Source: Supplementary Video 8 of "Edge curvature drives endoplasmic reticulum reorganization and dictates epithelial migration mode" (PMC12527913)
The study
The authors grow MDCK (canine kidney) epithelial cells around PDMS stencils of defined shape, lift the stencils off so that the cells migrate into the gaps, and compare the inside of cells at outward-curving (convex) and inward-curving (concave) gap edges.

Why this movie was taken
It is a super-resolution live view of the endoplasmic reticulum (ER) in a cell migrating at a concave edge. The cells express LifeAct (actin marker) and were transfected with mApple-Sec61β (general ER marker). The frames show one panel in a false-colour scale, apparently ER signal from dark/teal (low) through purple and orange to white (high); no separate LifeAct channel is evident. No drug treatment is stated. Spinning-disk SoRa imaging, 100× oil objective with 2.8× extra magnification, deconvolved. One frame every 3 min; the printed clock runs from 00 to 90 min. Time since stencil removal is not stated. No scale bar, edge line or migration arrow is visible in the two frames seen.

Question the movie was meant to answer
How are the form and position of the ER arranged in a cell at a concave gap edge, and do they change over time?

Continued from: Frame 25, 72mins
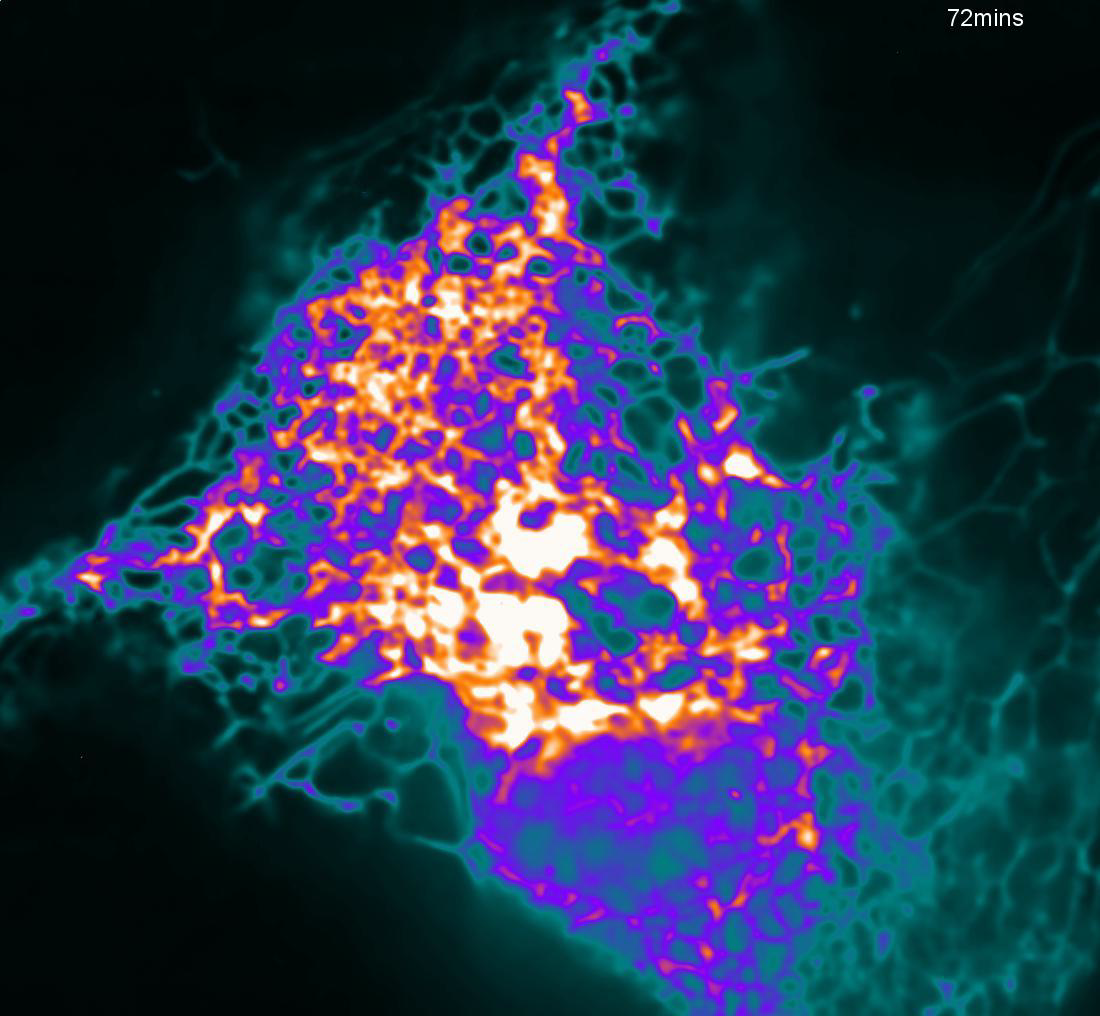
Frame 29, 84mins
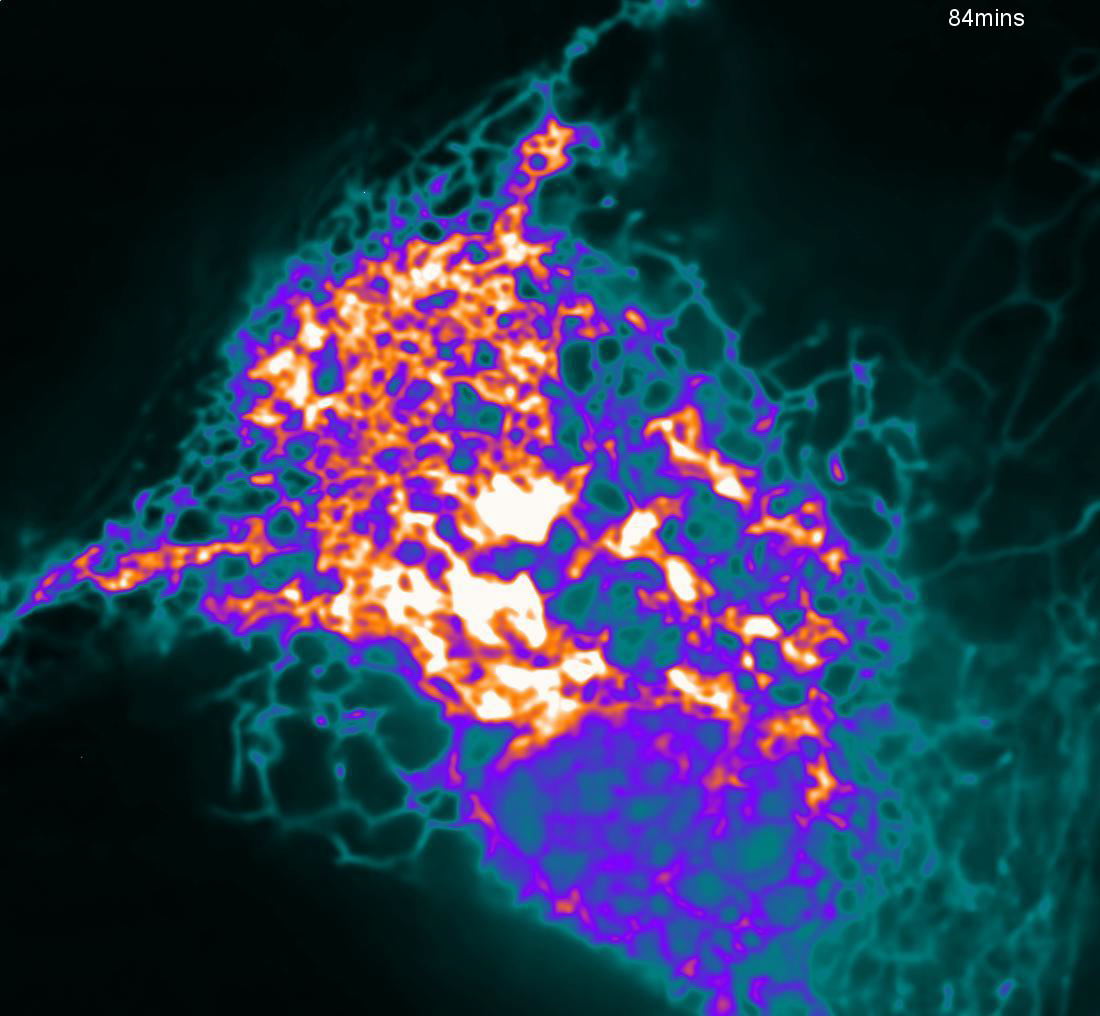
The cell keeps advancing and packs its edge ER tightly behind the gap margin. The perforated network draws into a broad, finely meshed dense zone whose front becomes more rounded and moves gapward with the nucleus and intense body. Between 72 and 84 min this front closes about a fifth of its distance to the margin. Tubule crowding and forward cytoplasmic transport probably contribute. A narrower fringe of small polygons still separates most of this zone from the gap.

Both corners now hold dense axial strands. The field-edge corner's open dense ring gives way to a straight, tapering strand, while the opposite corner's strand shortens, perhaps as that corner narrows.

The field-edge corner's gap-free flank refills with small polygons by 75 min, then passes through long bowed tubules and large loops to free ends by 84 min. Its loss of ER at 72 min was therefore temporary. On the cell's far flank, between the nucleus and the opposite corner, branched tubules extend and form large loops, while the dense ridge along the nuclear front breaks into patches.

The intense body's indentation closes, confirming reversible remodelling.

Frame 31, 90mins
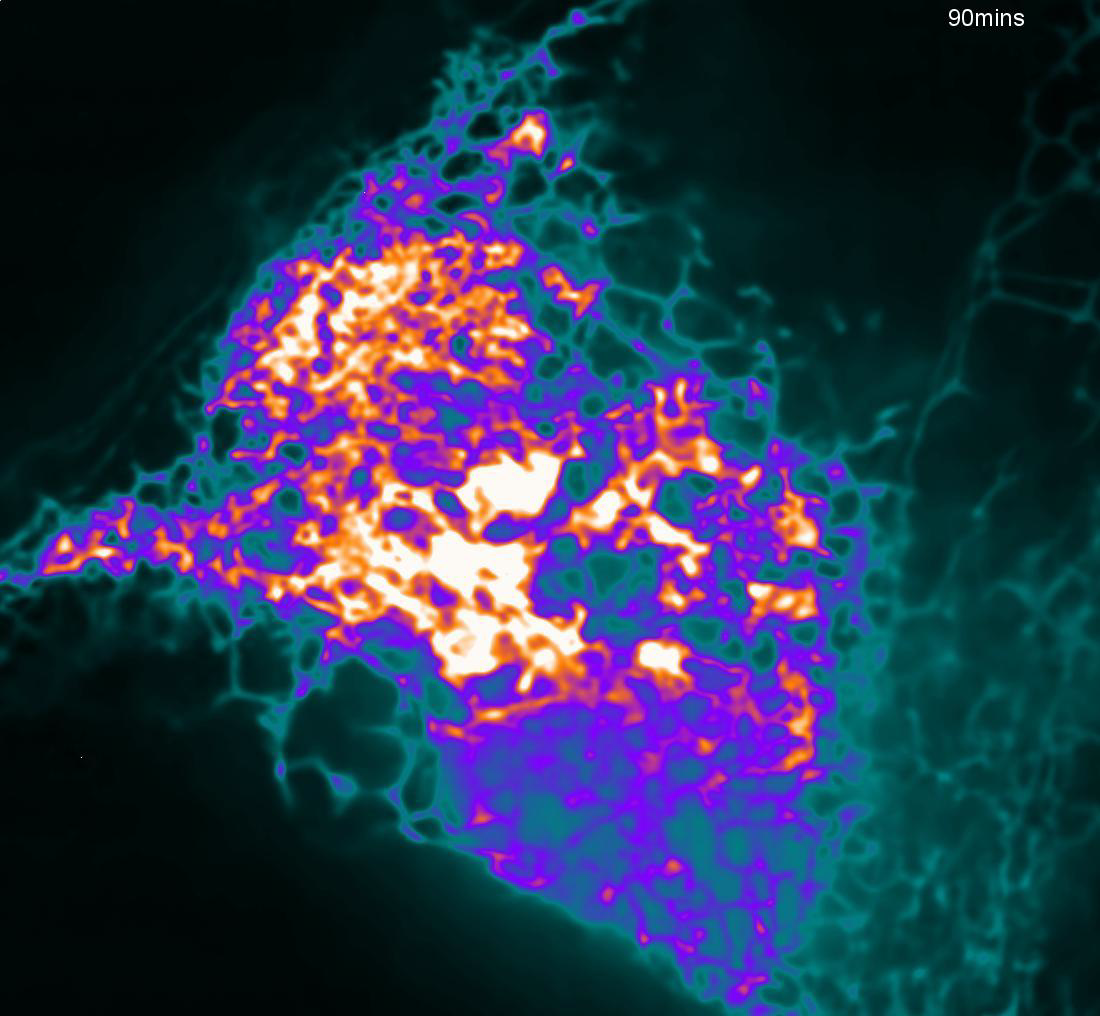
The cell ends the movie still advancing, and the ER loosens between its dense edge zone and the intense body. By 87 min a band of open, dimmer mesh appears there, and by 90 min dense membrane beside the body is sparser still while the edge zone has become more solid. The zone, the intense body and the margin advance by similar amounts, so the edge ER is not outrunning the rest. Membrane has more likely condensed into the zone or loosened behind it. Tubule links still cross the band, so the network stays continuous, and similarly open areas at 60 and 78 min suggest that it could close again. Membrane ahead of the nucleus meanwhile becomes more solid.

Both axial strands remodel. The opposite corner's strand breaks up, leaving a dense remnant within the corner while finer network fills the gap side. The field-edge corner's strand opens into a broader mesh. On its gap-free flank, free ends close into polygons by 87 min, then fewer large loops remain, drawn nearer the cell body. On the far flank, branches beside the nucleus shorten, while long tubules and large loops extend nearer the opposite corner.

Over 90 min, dense ER persistently occupies the space between nucleus and concave edge, while its local form keeps changing. Whether curvature causes this needs a convex-edge comparison.

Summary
This MDCK cell carries one continuous ER gapward while remodelling it locally. Its Sec61β-labelled membrane grades from dense patches ahead of the probable nucleus, consistent with sheets or packed tubules, into a thin polygonal tubular fringe at the gap margin. Motor-driven tubule growth, tension-driven sliding (PMC11494354) and atlastin fusion probably renew the tubules, as in other cells; none is reported by a marker here.

From 00 to 36 min the nucleus, ER and margin advance together, although whole-image steps show that stage movement adds to this. Dense patches near the edge broaden and move up behind the fringe by 24 min, then gather into a compact band by 36 min. Advance nearly stalls from 36 to 60 min, while the band splits by 48 min and relinks by 57 to 60 min, and bright ER draws in from the cell's far flank (36 to 48 min). Advance resumes by 72 min, and by 84 min the edge ER is a broad, finely meshed dense zone with a rounded front. By 87 to 90 min looser mesh lies between this zone and the perinuclear ER, though tubules still link them. Meanwhile the corner extensions repeatedly open, refill and narrow, and both hold dense axial strands by 84 min.

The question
The movie answers partly. In this cell, dense ER lies between nucleus and edge throughout (00 to 90 min), behind a fringe of tubules, so its broad position persists. Its form does not: edge patches scattered at 00 min compact, split and relink (36, 48, 60 min), then form a larger dense zone closer behind the margin (81 to 90 min). The dense membrane looks sheet-like in places, but perforations, thickness and focus prevent a firm separation of sheets from crowded tubules. The study's companion movie of the sheet marker Climp63 at a concave edge also shows dense signal in front of the nucleus, which favours some sheet content. With one cell, no convex comparison and no visible actin or microtubule channel, this movie cannot show that concave curvature causes this arrangement.

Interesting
1. An intense ER body stays ahead of the nucleus for 90 min, advancing with it while its outline changes, including an indentation around 72 min. It could be an ordinary thick sheet region or stacked membrane induced by overexpression. A bundling artefact is less likely: in COS-7 cells, Sec61β bundled ER and microtubules with small tags but not with an RFP tag (PMC6019657), and mApple is similarly large. Its persistence is clear; its identity is uncertain. Correlative electron microscopy and endogenous Sec61β tagging would test this.

2. The field-edge corner's flank facing away from the gap cycles between bowed tubules, free ends and polygons (about 45 to 90 min). This could reflect repeated membrane withdrawal and tubule re-fusion. I am fairly confident of the changes, less so of the cause. Faster imaging with membrane and microtubule markers, plus atlastin depletion, would help.

3. A looser band opens between the dense edge zone and perinuclear ER at 87 to 90 min, although the zone and the intense body advance equally. Membrane may be condensing locally rather than being pulled forward faster, and similar openings at 60 and 78 min suggest a fluctuation. Longer volumetric imaging, photoactivating one pool, and acute inhibition of myosin or kinesin would test it.

